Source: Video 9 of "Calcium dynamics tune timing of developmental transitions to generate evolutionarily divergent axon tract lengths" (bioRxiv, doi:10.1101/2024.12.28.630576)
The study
The authors grow brain organoids from human and mouse embryonic stem cells, slice them, follow axon growth and calcium activity, and test drugs acting on L-type voltage-gated calcium channels.

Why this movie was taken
It is the treated step of a before / drug / wash-out series on human organoid slices (day 96; human organoids are from H9 cells unless stated otherwise). Slices were incubated with 10 µM nimodipine, an L-type channel antagonist, for 1 h before filming. Cells express the calcium sensor GCaMP7f, delivered by AAV (syn construct; brighter when calcium rises). One panel, false colour; the scale is not explained but appears to run from dark blue (dim) to yellow (bright). Single plane, 1 frame per second; the printed clock runs from 0 to 240 s. Scale bar 50 µm. The frames carry no treatment label, so the condition comes from the caption and file order.

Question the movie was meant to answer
What calcium activity, if any, is seen in the slice in the presence of the drug, in which cells, and when?

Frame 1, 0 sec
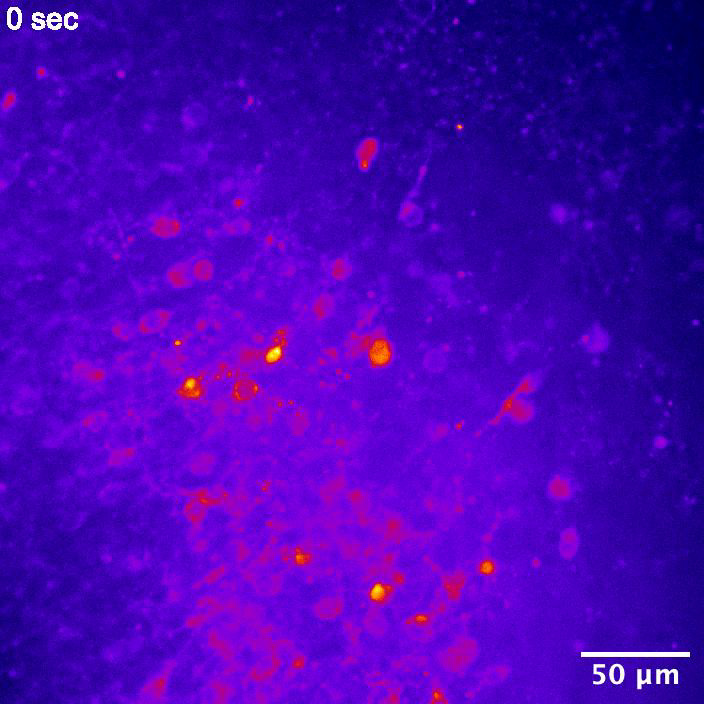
The tissue is a slice of human brain organoid at day 96, with neurons expressing GCaMP7f scattered through a dense felt of neurites. In developing neurons generally, depolarisation opens voltage-gated calcium channels. The L-type members (mainly Cav1.2 and Cav1.3) respond to sustained or repeated depolarisation and link activity to gene expression and growth. Nimodipine binds these channels and favours their closed, inactivated state, so the movie tests which calcium rises survive after an hour of block. N-, P/Q- and T-type channels, NMDA receptors and internal stores could still supply calcium, and at one frame per second a burst would appear as one slow flash rather than separate spikes.

At this moment sensor brightness differs widely between cells. A handful of compact somata are very bright, most are dim, and a few toward the sparse side carry a visible process, as expected of young neurons. Several somata are rings with a darker centre, consistent with GCaMP kept out of the nucleus. The brightest cells could be caught in a calcium rise, but they could equally hold high resting calcium, carry more virus-delivered sensor, or be unhealthy; the small bright granules are probably debris or sensor aggregates. One frame cannot separate these; only brightness that rises and falls will reveal activity.

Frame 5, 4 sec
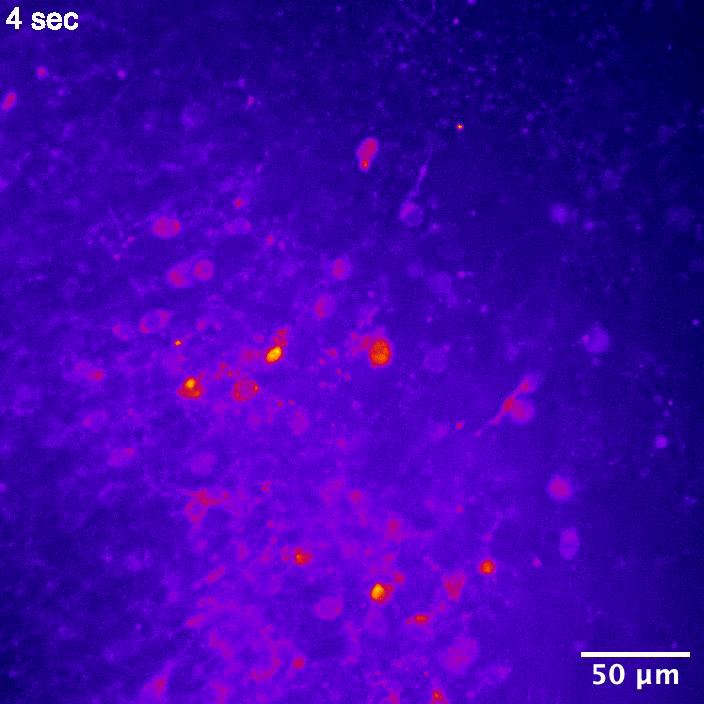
No neuron starts a calcium rise in these four seconds. Instead the signal sinks by roughly 10 to 14%, most of it in the first second, and the loss is proportional: the brightest somata, the dim ones, the dense felt of neurites and the nearly cell-free tissue at the sparse side all fall by about the same fraction. Two explanations could be considered. A shared burst may have been ending as filming began, with pumps and exchangers clearing calcium. Or the newly switched-on light may still have been settling while sensor and tissue autofluorescence lost signal, which typically falls fastest at first. The second is much more likely, because cells, neurites and almost empty tissue hold very different amounts of sensor and calcium, and the end of a burst should not dim them all equally.

The brightest somata dim in step with the rest and keep their rank, so they are probably not at the peak of a brief transient; high resting calcium, heavy sensor load or poor health now fit better. So far this is no evidence for activity that survives nimodipine, but four seconds is too short to show silence.

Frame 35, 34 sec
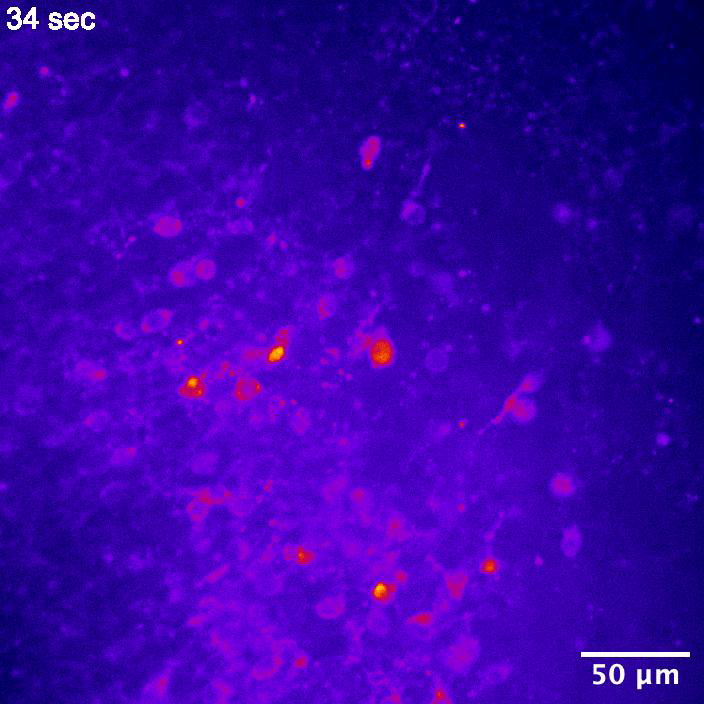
The neurons stay quiet over these thirty seconds: from one second to the next, no soma, process or patch of neurites brightens and then recovers. GCaMP7f instead keeps fading slowly, by about 5% in the felt of neurites and in many somata, while the brightest cells keep their rank. A fast early drop followed by a slow, shared decline with no rebound fits loss of signal under the light.

One cell goes the other way. A rounded soma on the sparse side, about 40 µm from a pair of touching cells, grows about a tenth brighter at its centre while the blurred halo around it dims. Light drawing in from halo to body suggests that this neuron is drifting into focus; a slow rise in its resting calcium is possible, but such a gradual climb is not a burst.

The persistently bright somata now look less like firing cells. A burst-driven rise would normally decay within seconds once pumps and exchangers clear calcium, so steady high calcium, heavy sensor load or poor health fits better.

The quiet is what L-type block could produce if these channels sustain the bursts, but this movie alone cannot separate that from sparse activity or a long natural pause. Isolated spikes falling between frames, or calcium changes too small for this sensor, could also have been missed.

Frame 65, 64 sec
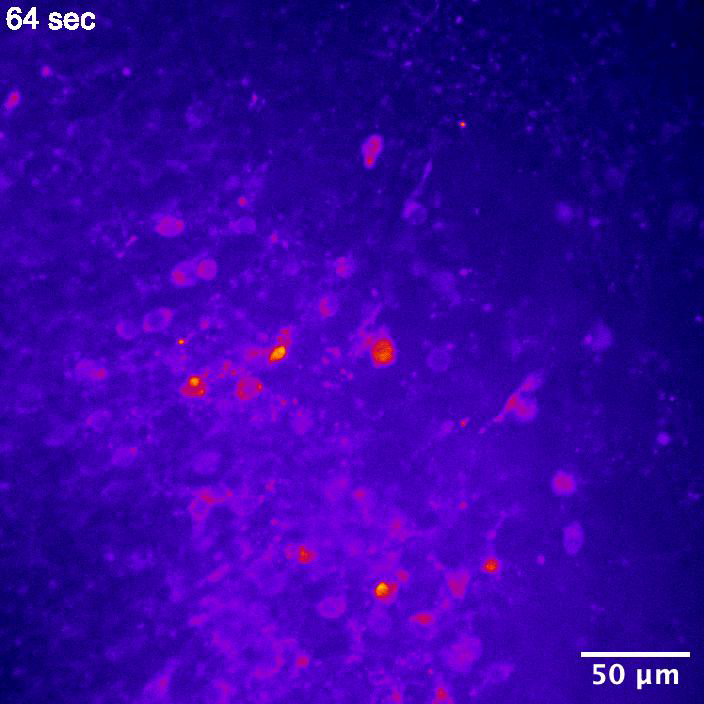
The neurons still show no clear calcium transient. From one second to the next, no soma or process lights up and recovers on its own, and the brightest cells stay bright in the same order. That is now about a minute without a resolvable event. The steady glow of those cells therefore says more about sensor load, resting calcium or health than about firing.

The whole field brightens by about 2% at 49 to 51 s and dims by about 5% at 58 to 59 s. Somata, neurites and nearly cell-free tissue all change by almost the same fraction, so these are fluctuations of the light or detector, not a network burst.

The fade under the light continues, at about 4% in the felt and most somata. The rounded soma on the sparse side again grows brighter and more sharply outlined, as expected of a cell still coming into focus. Prolonged quiet remains compatible with L-type block, but only the untreated and wash-out recordings could show that nimodipine causes it.

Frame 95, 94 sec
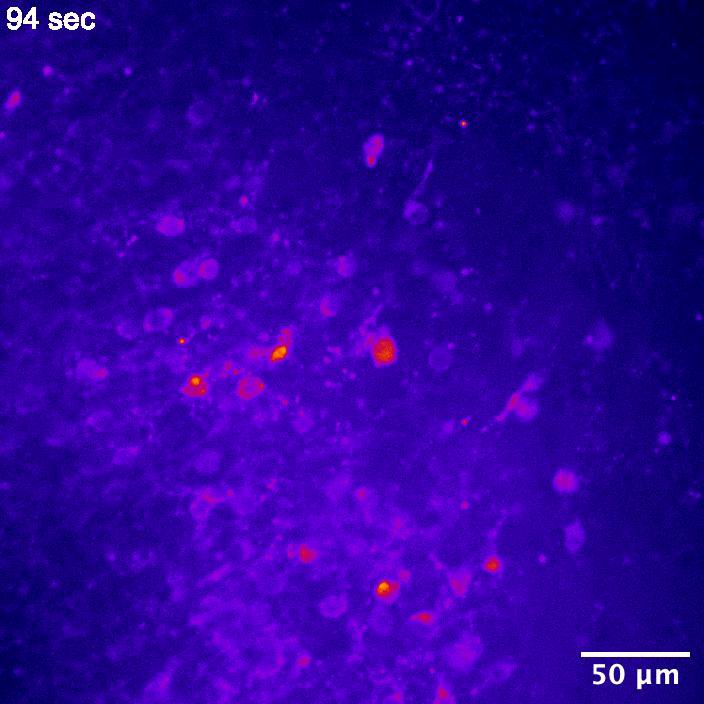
The neurons remain quiet: from one second to the next, no soma, process or patch of neurites brightens and recovers, so about a minute and a half has passed without a resolvable transient. Dim somata still show the sensor as a ring around a darker nucleus. The largest of the bright somata instead looks filled, which in other GCaMP work often accompanies heavy expression or poor health; in neonatal mouse slices, GCaMP-filled neurons took no part in evoked network activity (PMC11232372). Its steady glow is therefore probably not firing.

The neurite felt and several dim somata end a few percent dimmer than at 64 s. Part of this is a brief, uniform dip of the whole field at 94 to 95 s, which also dims nearly cell-free tissue and so is not calcium; continued bleaching is the likeliest cause of the rest, and a slight tissue drift could add to it. Resting calcium could also be falling, but after an hour in nimodipine the block should already be near steady state, so a fresh drug effect is less likely. Isolated spikes between frames or very weak signals could still be missed.

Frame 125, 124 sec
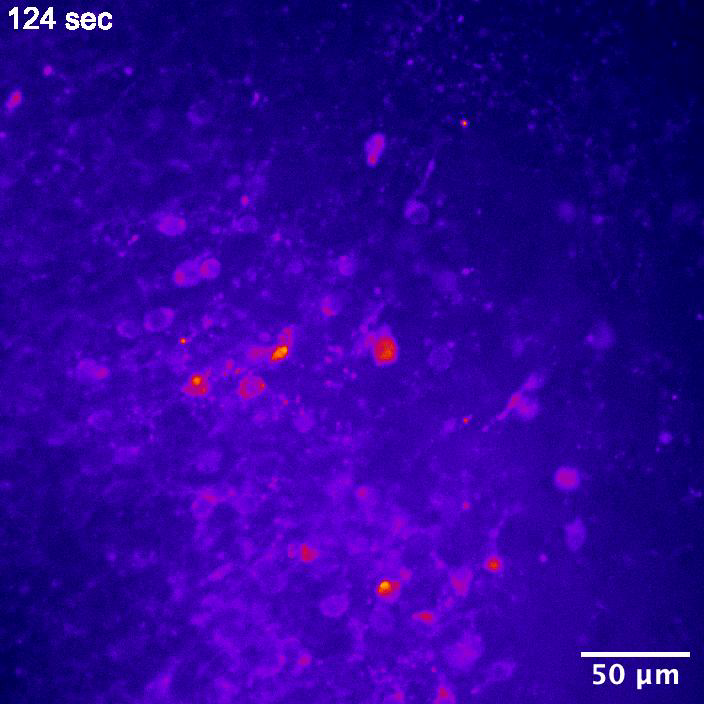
The neurons stay quiet through the two-minute mark: from one second to the next, no soma, process or patch of neurites brightens and recovers beyond the flicker. At 99 s the whole field lifts by about 3% for roughly one second. Somata, neurites and nearly cell-free tissue share it almost equally, as they did near 50 s, so the pair is flicker of the light and not a slow network rhythm.

The brightest somata keep their rank, and the largest still looks filled rather than ringed. Small differences in how crisply some rings and bright centres appear come with a slight tissue drift, so they probably reflect focus rather than calcium. The rounded soma on the sparse side fits this: its centre still brightens slightly as its halo shrinks.

The felt ends a few percent dimmer, consistent with slow bleaching. The longer quiet makes frequent, strong bursts unlikely under nimodipine in this field, but rare bursts, isolated spikes between frames and signals too weak for GCaMP7f remain possible.

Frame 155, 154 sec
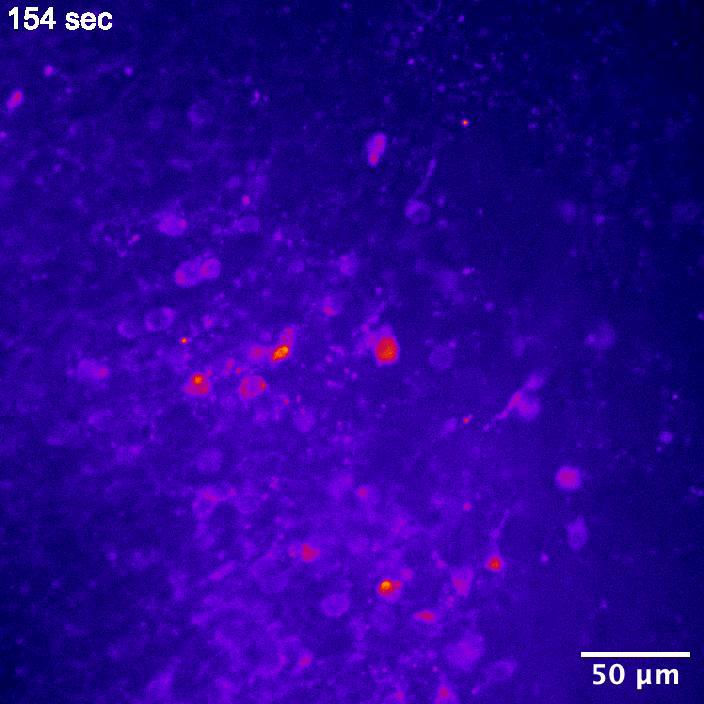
The neurons remain quiet through 154 s: from one second to the next, no soma, process or patch of neurites brightens and recovers. The neurite felt again ends slightly dimmer, and the brightest somata keep their rank, as expected if bleaching continues and resting calcium is roughly steady.

Many dim neurons still keep the sensor out of their nuclei, and those with visible processes show no swelling, beading or retraction. Gross deterioration during filming is therefore an unlikely reason for the quiet, though intact shape does not prove that these cells can still fire; recovery after wash-out would be the better test. A few dim somata look slightly clearer or more filled than at 124 s, but with continuing slight tissue drift this is probably a small change in focal plane, not calcium.

The added half minute makes frequent strong bursts less likely still, without showing that nimodipine is the cause.

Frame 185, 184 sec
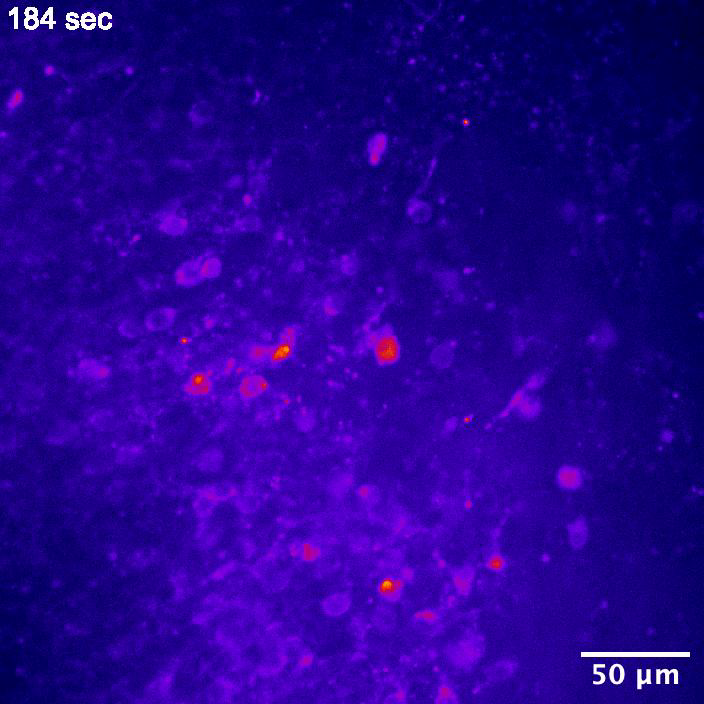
The neurons stay quiet past three minutes: from one second to the next, no soma brightens and recovers. The only local flicker is in a neurite-sized spot among the dim ringed somata, which brightens by about 10% for two seconds near 168 s. It could be a faint local calcium signal, but a small body passing through the focal plane fits at least as well, and no soma joins it. At 170 to 171 s the whole field, nearly cell-free tissue included, dips by about 6% and returns, which points to the light and not to calcium. The neurite felt ends a few percent dimmer, as slow bleaching would predict.

Two of the bright somata carry their strongest signal in a small, off-centre spot that keeps its place within the cell. Free cytosolic calcium would spread and be cleared within seconds, so a fixed spot is more likely clumped sensor or autofluorescent material in lysosomes, though a compact cell overlapping in depth could look similar. Either way, it is not evidence of firing.

The rounded soma on the sparse side has stopped brightening and holds steady, as expected once a drifting cell has come into focus.

Steady resting signal without resolvable bursts remains compatible with L-type block, but gives no new evidence that nimodipine causes it.

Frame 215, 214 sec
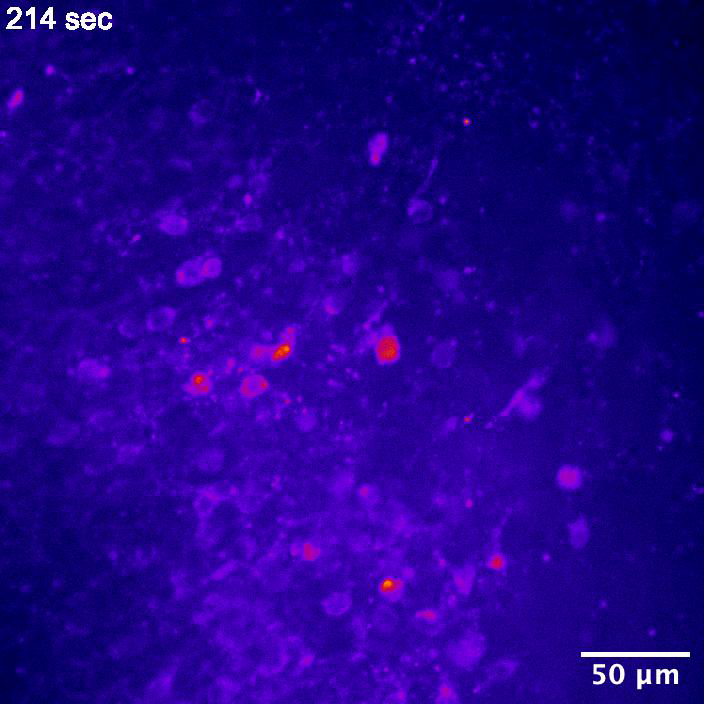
The neurons stay quiet through 214 s: from one second to the next, no soma, process or patch of neurites brightens and recovers. The neurite felt ends about 5% dimmer, and the largest filled soma loses about 3%. The rounded soma on the sparse side, which had been brightening, now fades by a few percent with the rest. A small loss shared by bright and dim structures fits continued bleaching better than a calcium change in particular cells. The off-centre spots in two bright somata still hold their place while dimming with their cell bodies, which further supports clumped sensor or autofluorescent material.

The length of the quiet now limits what could be happening. If long-lasting bursts came at random about once a minute, three and a half minutes without one would be unlikely, roughly a 3% chance. Bursts every several minutes, or isolated spikes falling between frames, are not excluded. Such low activity is compatible with L-type block, but its cause still rests on the untreated and wash-out recordings.

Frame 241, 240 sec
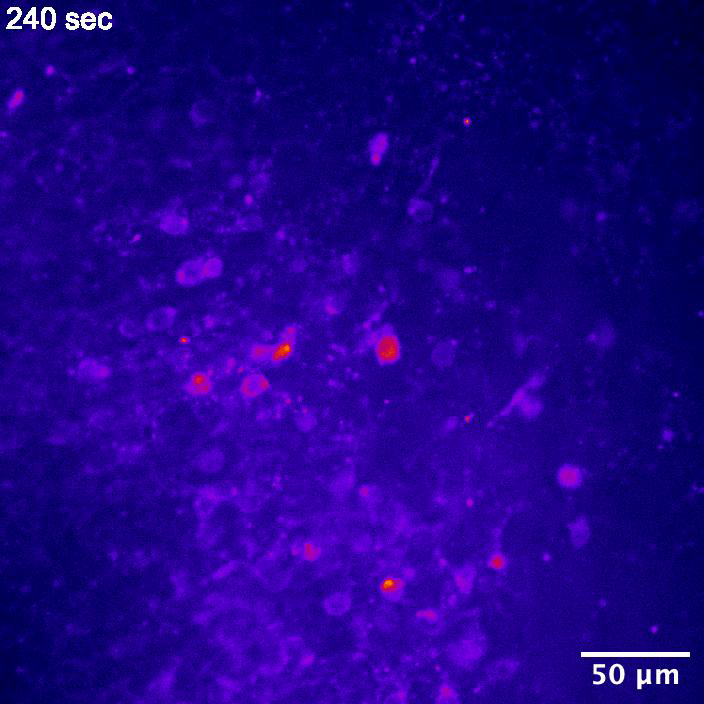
The neurons end the recording as they began it, without a resolvable calcium transient in any soma. The neurite felt dims slightly again, as bleaching would predict, and the off-centre spots in two bright somata lose 3 to 4%, in step with the cell bodies around them.

Two tiny structures do change. A neurite-sized spot beside a small, dim, elongated body, near the pair of touching cells, brightens by about 15% near 217 s and settles back by about 226 s. Weak local calcium in a varicosity is possible, but so is a brief shift in focus, and no soma follows. A granule already faintly present in the felt climbs gradually, by about half, from about 214 s to the end without falling back, so it is probably drifting into focus.

Four minutes of quiet means that long-lasting shared bursts, if they occur at random, are probably rarer than about one every 80 s. Quiet in GCaMP7f is not electrical silence, however. If L-type channels carry much of the calcium entry during firing, neurons could still spike under nimodipine with little calcium signal; block could also suppress the bursts themselves. Voltage recordings would separate these, while the untreated and wash-out movies must show whether the quiet is drug-dependent and reversible.

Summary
In developing neurons, depolarisation opens voltage-gated calcium channels. L-type channels favour sustained or repeated depolarisation, while other channels, NMDA receptors and internal stores can also raise cytosolic calcium. Here, neurons in a human organoid slice, reported to have spent an hour in nimodipine, showed no resolvable GCaMP7f transient in any soma from 0 to 240 s. Signal fell by roughly 10 to 14% in the first four seconds, equally in bright somata, dim somata, neurite felt and nearly cell-free tissue, then by about a quarter more in most structures by the end. A uniform loss of this kind fits settling light and bleaching, not the tail of a burst, and the untreated and wash-out recordings begin with a similar drop. Small lifts near 50 and 99 s and dips near 58, 94 and 170 s were also shared by the whole field, so they were not network activity. The brightest somata kept their rank, so they were probably not firing in bursts. Many neurons kept a dark nucleus and their visible processes showed no beading or retraction, which argues against gross deterioration but does not prove excitability.

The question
No soma showed convincing calcium activity at any second. A brief rise of about a tenth across a whole soma would have stood out. The only local rises and recoveries were in two neurite-sized spots, near 168 s (about 10%, two seconds) and from about 215 to 225 s (about 15%); both are ambiguous between weak local calcium and focus. The movie therefore answers the question clearly for somatic and network events in this field, and only partly for isolated spikes between frames, very weak signals and rare bursts. The companion recordings show what is missing: before drug and after wash-out, individual somata and processes brighten at different times, mostly for about 5 to 40 s. A rise of 20% over local baseline occurred about fifty times in 300 s before and about eighty times in 240 s after, and never here. That supports a reversible, drug-linked loss of calcium transients. It does not prove it, because the three recordings show different-looking fields whose cells cannot be matched, and one series cannot exclude differences between regions or handling.

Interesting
Two bright somata hold an off-centre spot that stays within the cell through 240 s while fading with the rest of the cell. I think clumped sensor or lysosomal autofluorescence is likely, with moderate confidence. Lysosome labelling, and imaging slices without sensor, would test this.

The largest bright soma looks filled, whereas many dim ones are rings. Sensor entry into its nucleus through heavy expression or poor health is plausible, with low to moderate confidence, since out-of-focus light could fill a ring. In neonatal mouse slices, GCaMP-filled neurons did not join evoked network activity (PMC11232372). Optical sections with nuclear and viability dyes would help.

One neuron did not follow the shared fade: a rounded soma on the sparse side grew about a quarter brighter at its centre between 4 and about 154 s, held steady, then faded with the others, while two touching cells nearby faded much as the rest of the tissue did. Its halo shrank as its body brightened, and the tissue drifted sideways by about 4 µm, so drift into focus is the likeliest cause, with moderate confidence. A slow rise in resting calcium remains possible. A calcium-insensitive red marker, z-stacks and a final ionomycin calibration would separate these.

